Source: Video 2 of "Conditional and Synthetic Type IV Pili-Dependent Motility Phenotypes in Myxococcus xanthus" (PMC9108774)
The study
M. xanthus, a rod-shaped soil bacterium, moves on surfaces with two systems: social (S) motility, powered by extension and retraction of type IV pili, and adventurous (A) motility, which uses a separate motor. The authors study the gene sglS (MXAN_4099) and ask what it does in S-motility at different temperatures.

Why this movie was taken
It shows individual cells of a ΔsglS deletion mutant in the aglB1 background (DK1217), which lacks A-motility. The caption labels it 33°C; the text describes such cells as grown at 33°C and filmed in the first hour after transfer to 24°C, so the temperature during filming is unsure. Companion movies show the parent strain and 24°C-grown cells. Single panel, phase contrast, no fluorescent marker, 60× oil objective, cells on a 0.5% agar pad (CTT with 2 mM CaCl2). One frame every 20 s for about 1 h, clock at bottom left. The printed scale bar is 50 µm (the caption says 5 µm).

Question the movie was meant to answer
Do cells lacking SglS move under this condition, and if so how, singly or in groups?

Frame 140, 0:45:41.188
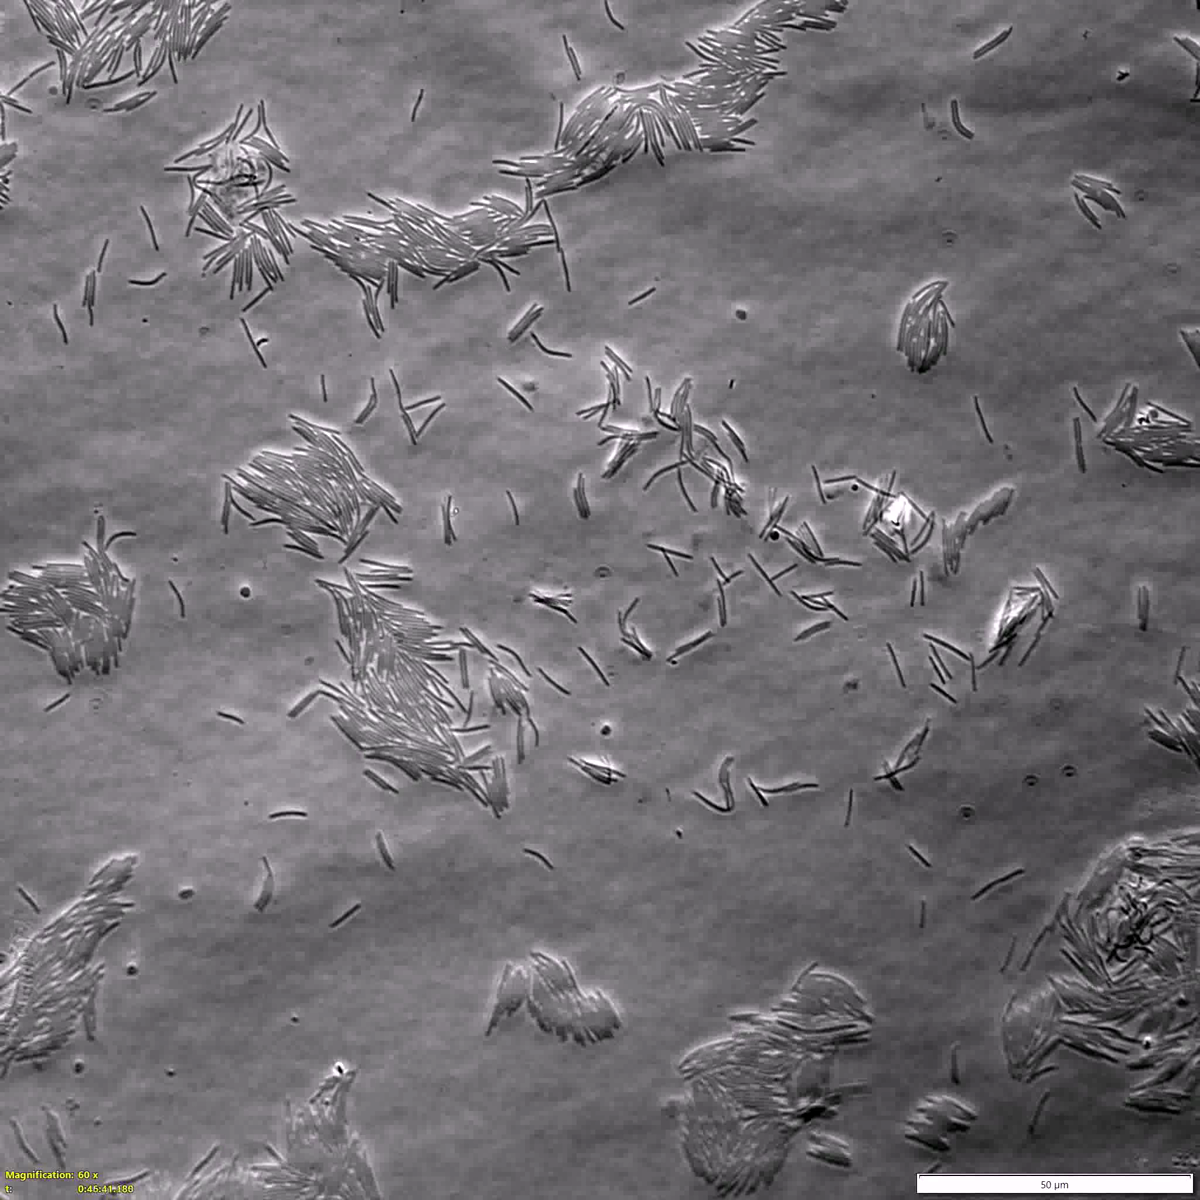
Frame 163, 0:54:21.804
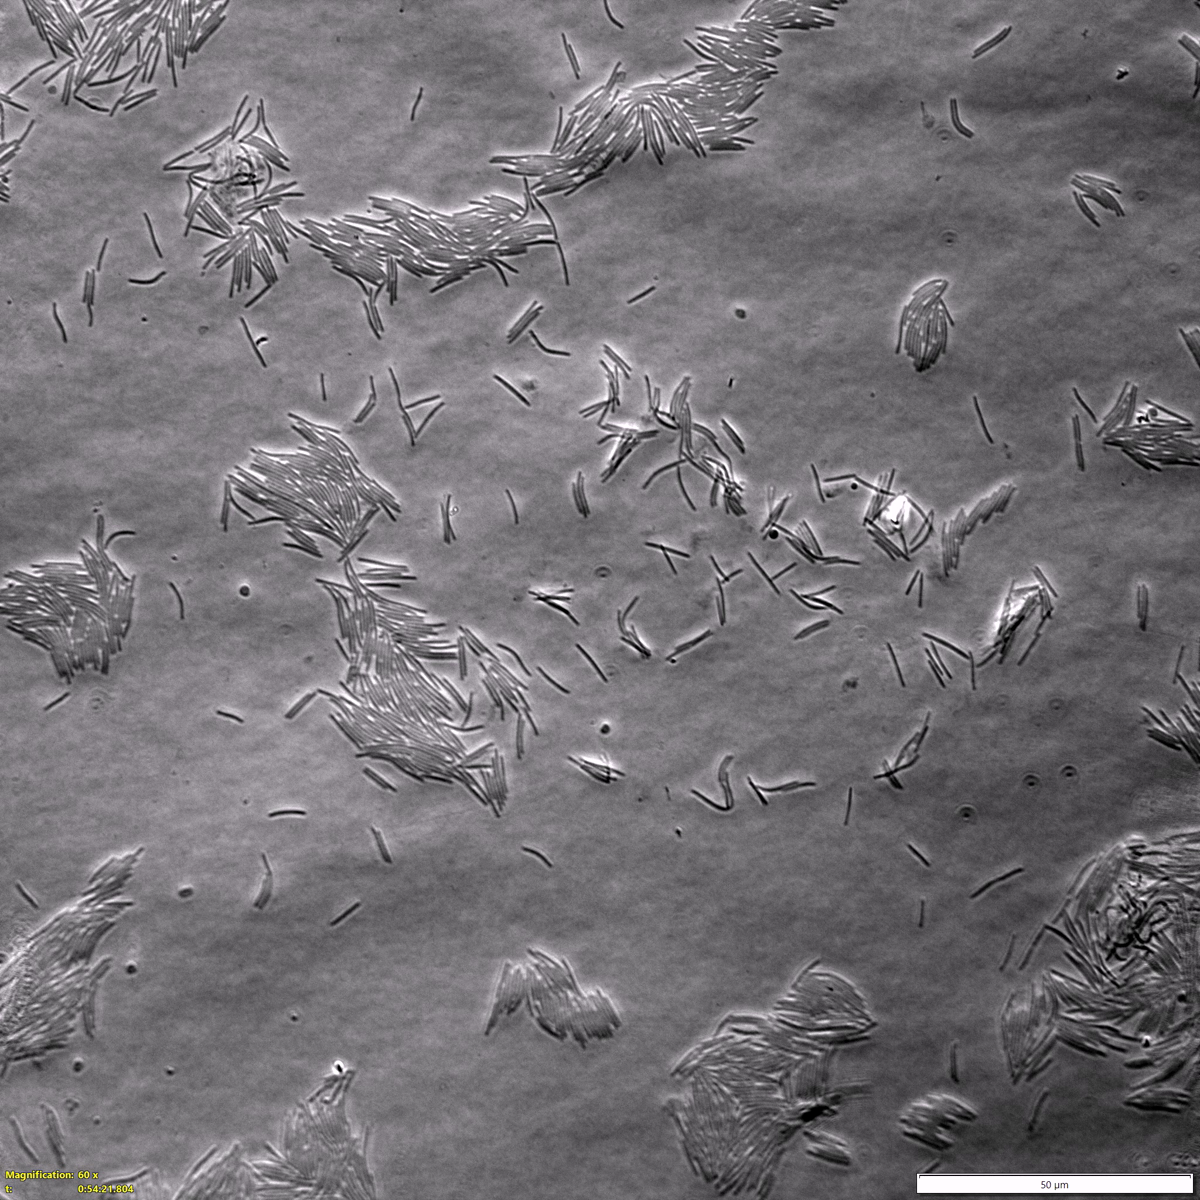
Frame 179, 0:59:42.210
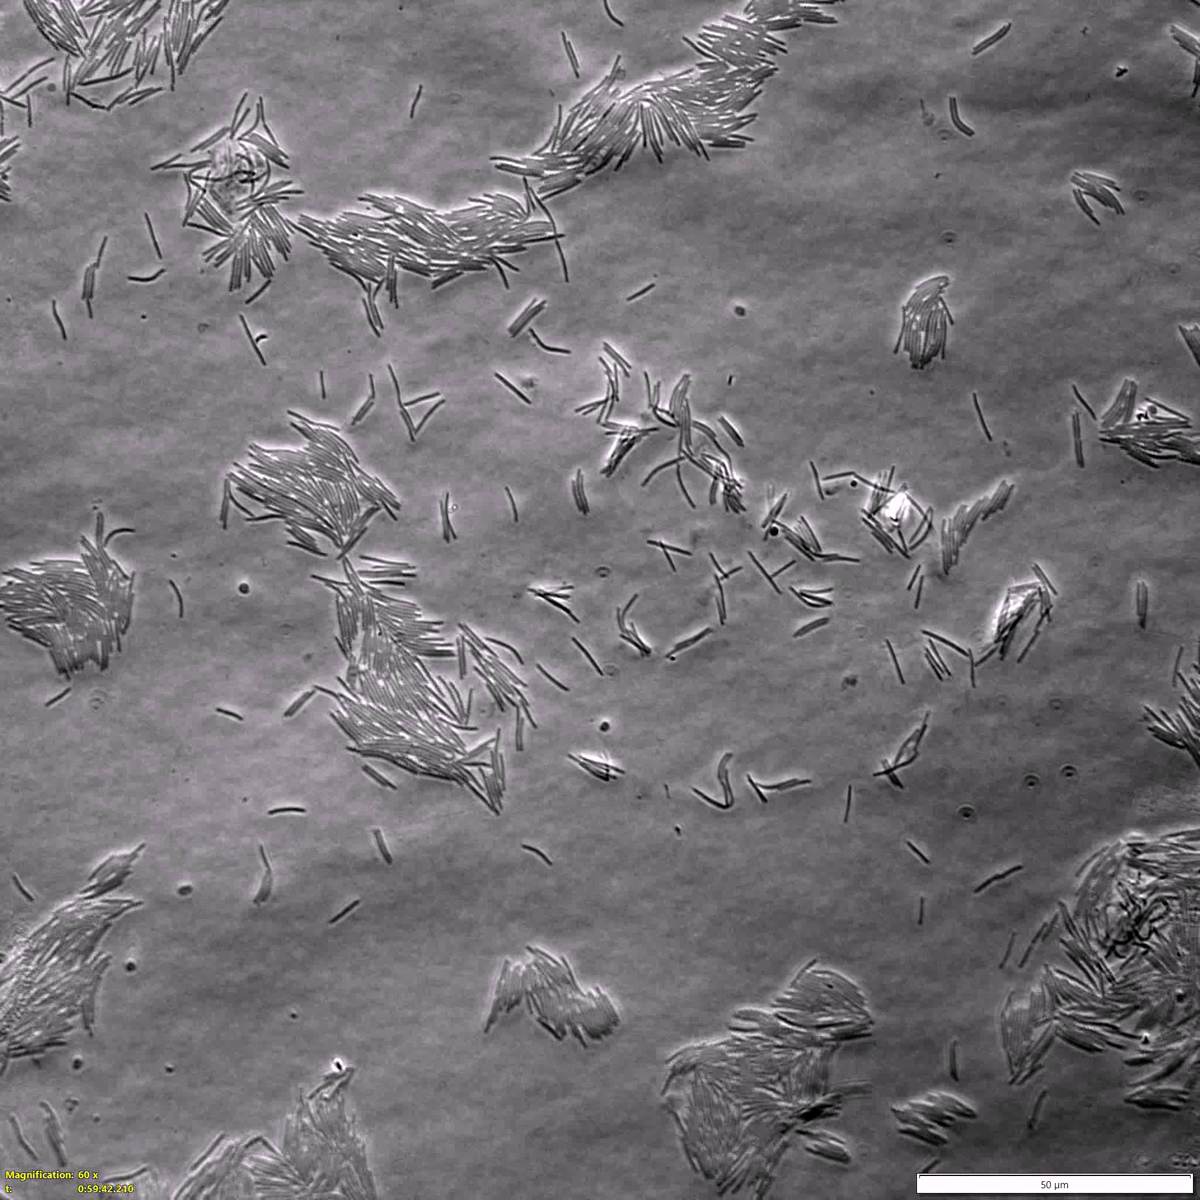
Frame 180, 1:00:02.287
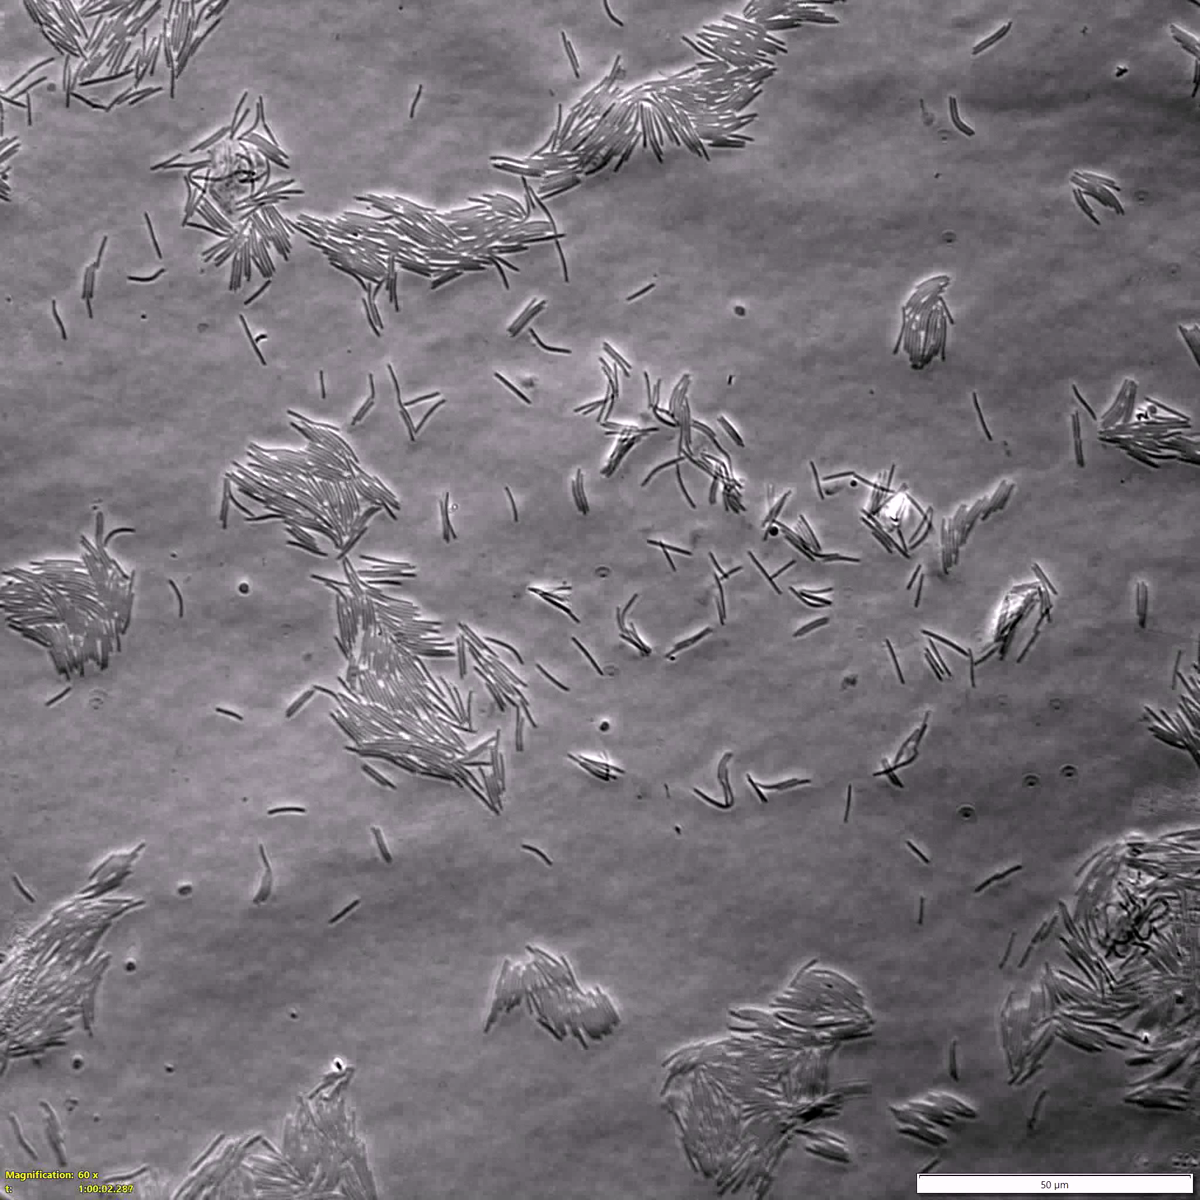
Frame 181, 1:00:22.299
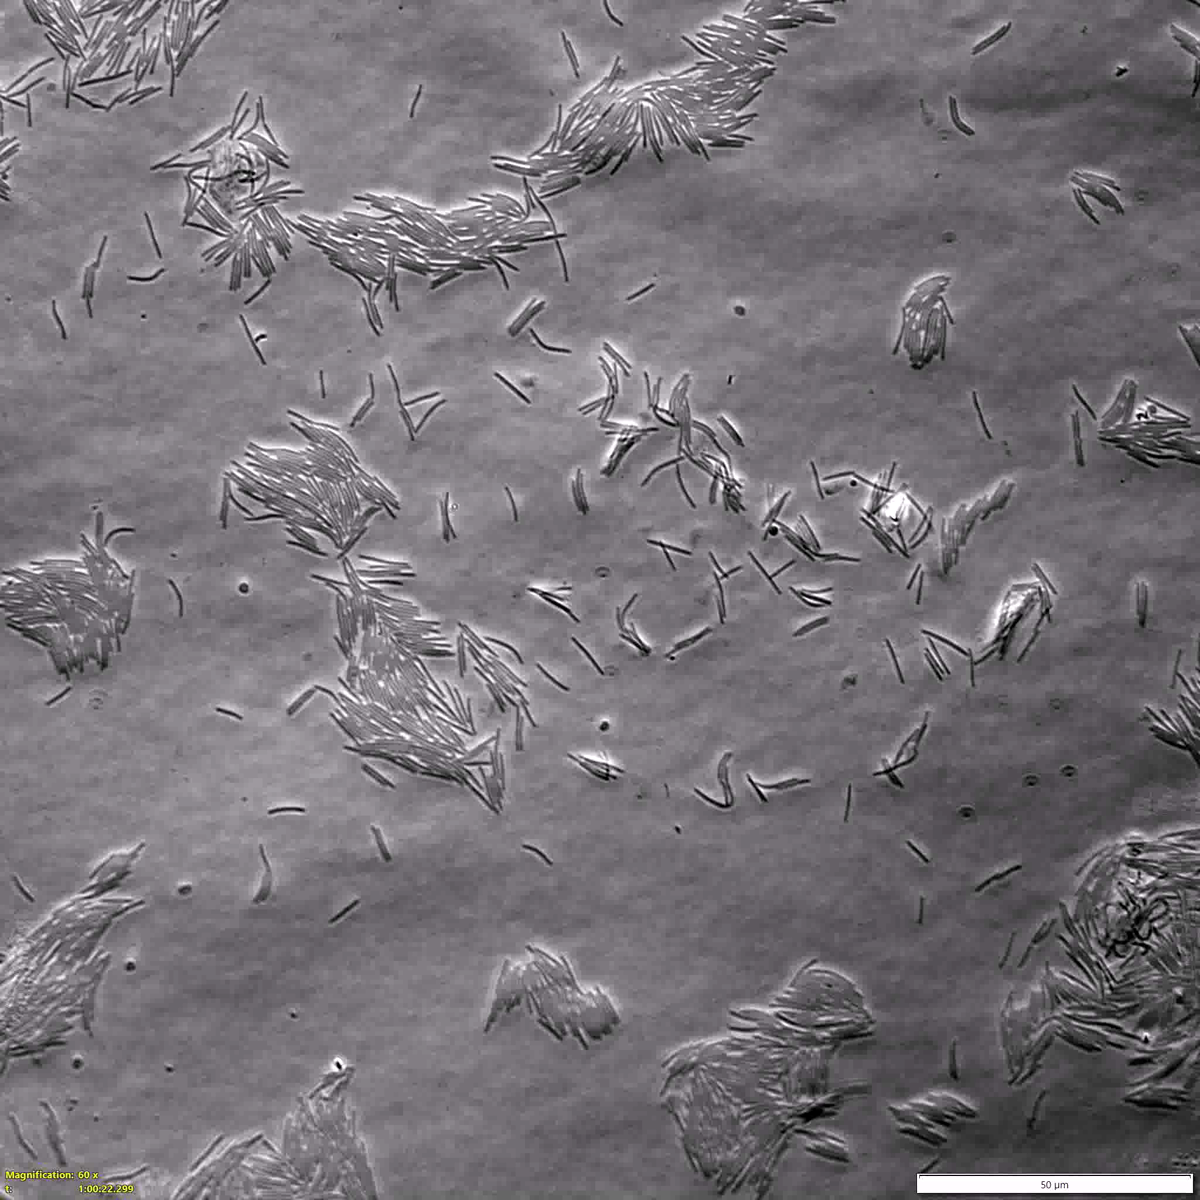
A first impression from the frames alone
Two cells leave different groups and both stop against the same neighbour. Seen: one rod leaves the loose raft and crosses about 5 µm of open agar. A second leaves a nearby bundle after a pause of minutes, and both come to rest touching the same cell. Established: exopolysaccharide on neighbours can anchor pili and trigger their retraction. Inference: that neighbour may be an unusually good anchor, so triggering of retraction by a suitable target, rather than the motor alone, may limit the mutant. With only two cells, it could also just be the nearest neighbour in reach.

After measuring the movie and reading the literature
Two mutant bacteria end up touching one neighbour
In a mutant that hardly moves, two bacteria leave different clumps a few minutes apart and both end touching the same nearby cell, but one of the two was already pointing at that cell and for the other it was almost the nearest thing in reach, so nothing shows that this neighbour is special.

What could not be tested comes first: with 2 cells, no pilus or exopolysaccharide label and no matched set of slides, preference for an anchor cannot be shown or excluded by this movie.

The event itself is real: 2 of 2 cells touch the same neighbour, N. Near the upper left corner of a nearly still field of ΔsglS aglB1 cells, one rod slides out of a loose raft from f154-155 and its front reaches N at f169-170, about 9.5 µm in 5 min (kymograph; scale). A second rod pokes out of a small bundle at f155-159, waits about 4 min, then turns about 25°, frees itself and reaches N's tip at f175. Drift is only a few pixels and a debris spot beside the cells stays put. Two details need correcting: the first tip travels nearer 10 µm than 5, and the second cell slides about 2 µm past N's tip, with only 2 min of film left.

Whether N is a special anchor is another matter. From f157 the first cell's axis already pointed at N, the first object met over some 34° of headings. The second cell was 2 µm from N, almost the nearest thing in front of it. Across the field, 59% of random outward paths from a group meet something within 10 µm. N was in place from frame 1 and touches other rods, so the first cell may equally have been pulled by one of those. Of 4 other movers inspected in this movie, 2 ended on other cells and 2 on bare agar. In small crops of the parent (Video 1) and the mutant at 24°C (Video 4), cells join and leave neighbours within minutes; I did not count these.

Against my reading, the second cell's axis missed N by 62-82° and it turned towards it. A pilus attached to N would do that; so might elastic straightening as its rear came free. N showed no pull towards it beforehand. The mechanism is untested.

The paper says about 1% of ΔsglS cells move a cell length in this hour, and argues for a retraction defect with normal exopolysaccharide and excess pili; it says nothing of destinations. Rare, short movements are also described for ΔpilU cells by the same laboratory, and binding of pili to exopolysaccharide on adjacent cells or trails is already stated in print. I score this as an ordinary example of known residual pilus motility. A useful test would compare many slides with axis- and distance-matched random paths, with pili and exopolysaccharide labelled.

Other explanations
Probabilities are my judgement; 2 and 3 may coexist with the best explanation.
1) N is an unusually good anchor (more exopolysaccharide) that triggers retraction (about 5%). For: 2 of 2 cells arrive within about 2 min (f169-170, f175); cell 2 turns towards it. Against: axis accounts for 1 and proximity for the other; in 14 sampled frames from 1 to 155 N stood in the same place with no cell yet out at it; N is one of several touching rods, so cell 1 may have been pulled by any of them; no EPS or pilus label.
2) Pilus anchored on N for cell 2, i.e. ordinary pilus-EPS contact without N being special (about 35%). For: pause, bend and jump. Against: no displacement of N towards cell 2 before the jump.
3) Elastic release of cell 2 from its bundle with incidental contact (about 30%). For: the turn coincides with rear detachment at f174-175. Against: net forward advance needs more than straightening.
4) Passive movement by moving groups, surface liquid, stage drift or focus (under 5% as sole cause). Drift is excluded by the local reference; focus change does not displace a rod by 50 px. Capillary forces or raft loosening could help cell 1; not tested.

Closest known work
Nearest opened: PMC3016331 (by passages): states that pili recognise and bind EPS of an adjacent cell or slime trail, and that shed EPS anchors single-cell S-motility. Covers the anchor idea; differs in strains and methylcellulose setting.
PMC13584747 (by passages): same lab, ΔpilU; about 10% of mutant cells make short, infrequent movements in 30 min at 33°C with 2 mM CaCl2, pili and EPS present; attributed to weak retraction; suggests SglS/SglT may act in a PilU pathway. Same kind of rare residual movement; different gene; no neighbour targets in the passages read.
PMC9108774 (source, opened): same strain and movie; about 1% of cells move; no destinations.
Abstract only: PMC4319316 (EPS on a neighbouring cell proposed to anchor the pilus and trigger retraction), PMC12691611 (pilin W146 and glucosamine in EPS), PMC4731782 (single-cell pilus motility and EPS), PMC4263163 (pilus slingshot in P. aeruginosa).
Left as new: only the anecdote that 2 ΔsglS cells touched one neighbour.

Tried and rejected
First mistook the three-cell packet near (130,105) for the 'small bundle'; the pair in the finding is the one at the left edge. An apparent 15° rotation of N from axis fits was rejected: at f181 N's mask is cut by the box and merges with cell 1. Template match of N's tip after f174 is unreliable because cell 2 overlaps it. The survey of newly occupied bare agar (24 hits; 3 of them, at (50,78), (28,131), (34,88), are cells 1 and 2) mixes true slides with raft edges creeping and focus change, so it gave examples only. A slightly stricter survey on Video 6 gave 0 though the paper says about 5% move there, so that zero is not used. Late-movie turnover rises (new area over 30 frames 0.032 from f20, 0.086 from f140), compatible with early recovery, but focus and drift also change late, so not claimed. Measurements against my ordinary reading: cell 2's axis misses N by 62-82° and it turned about 25° towards it; only 19% of random rays meet anything within 12 px, so N's closeness to cell 2 was not typical. The ray test treats all directions as equal and ignores cells beyond the left edge.

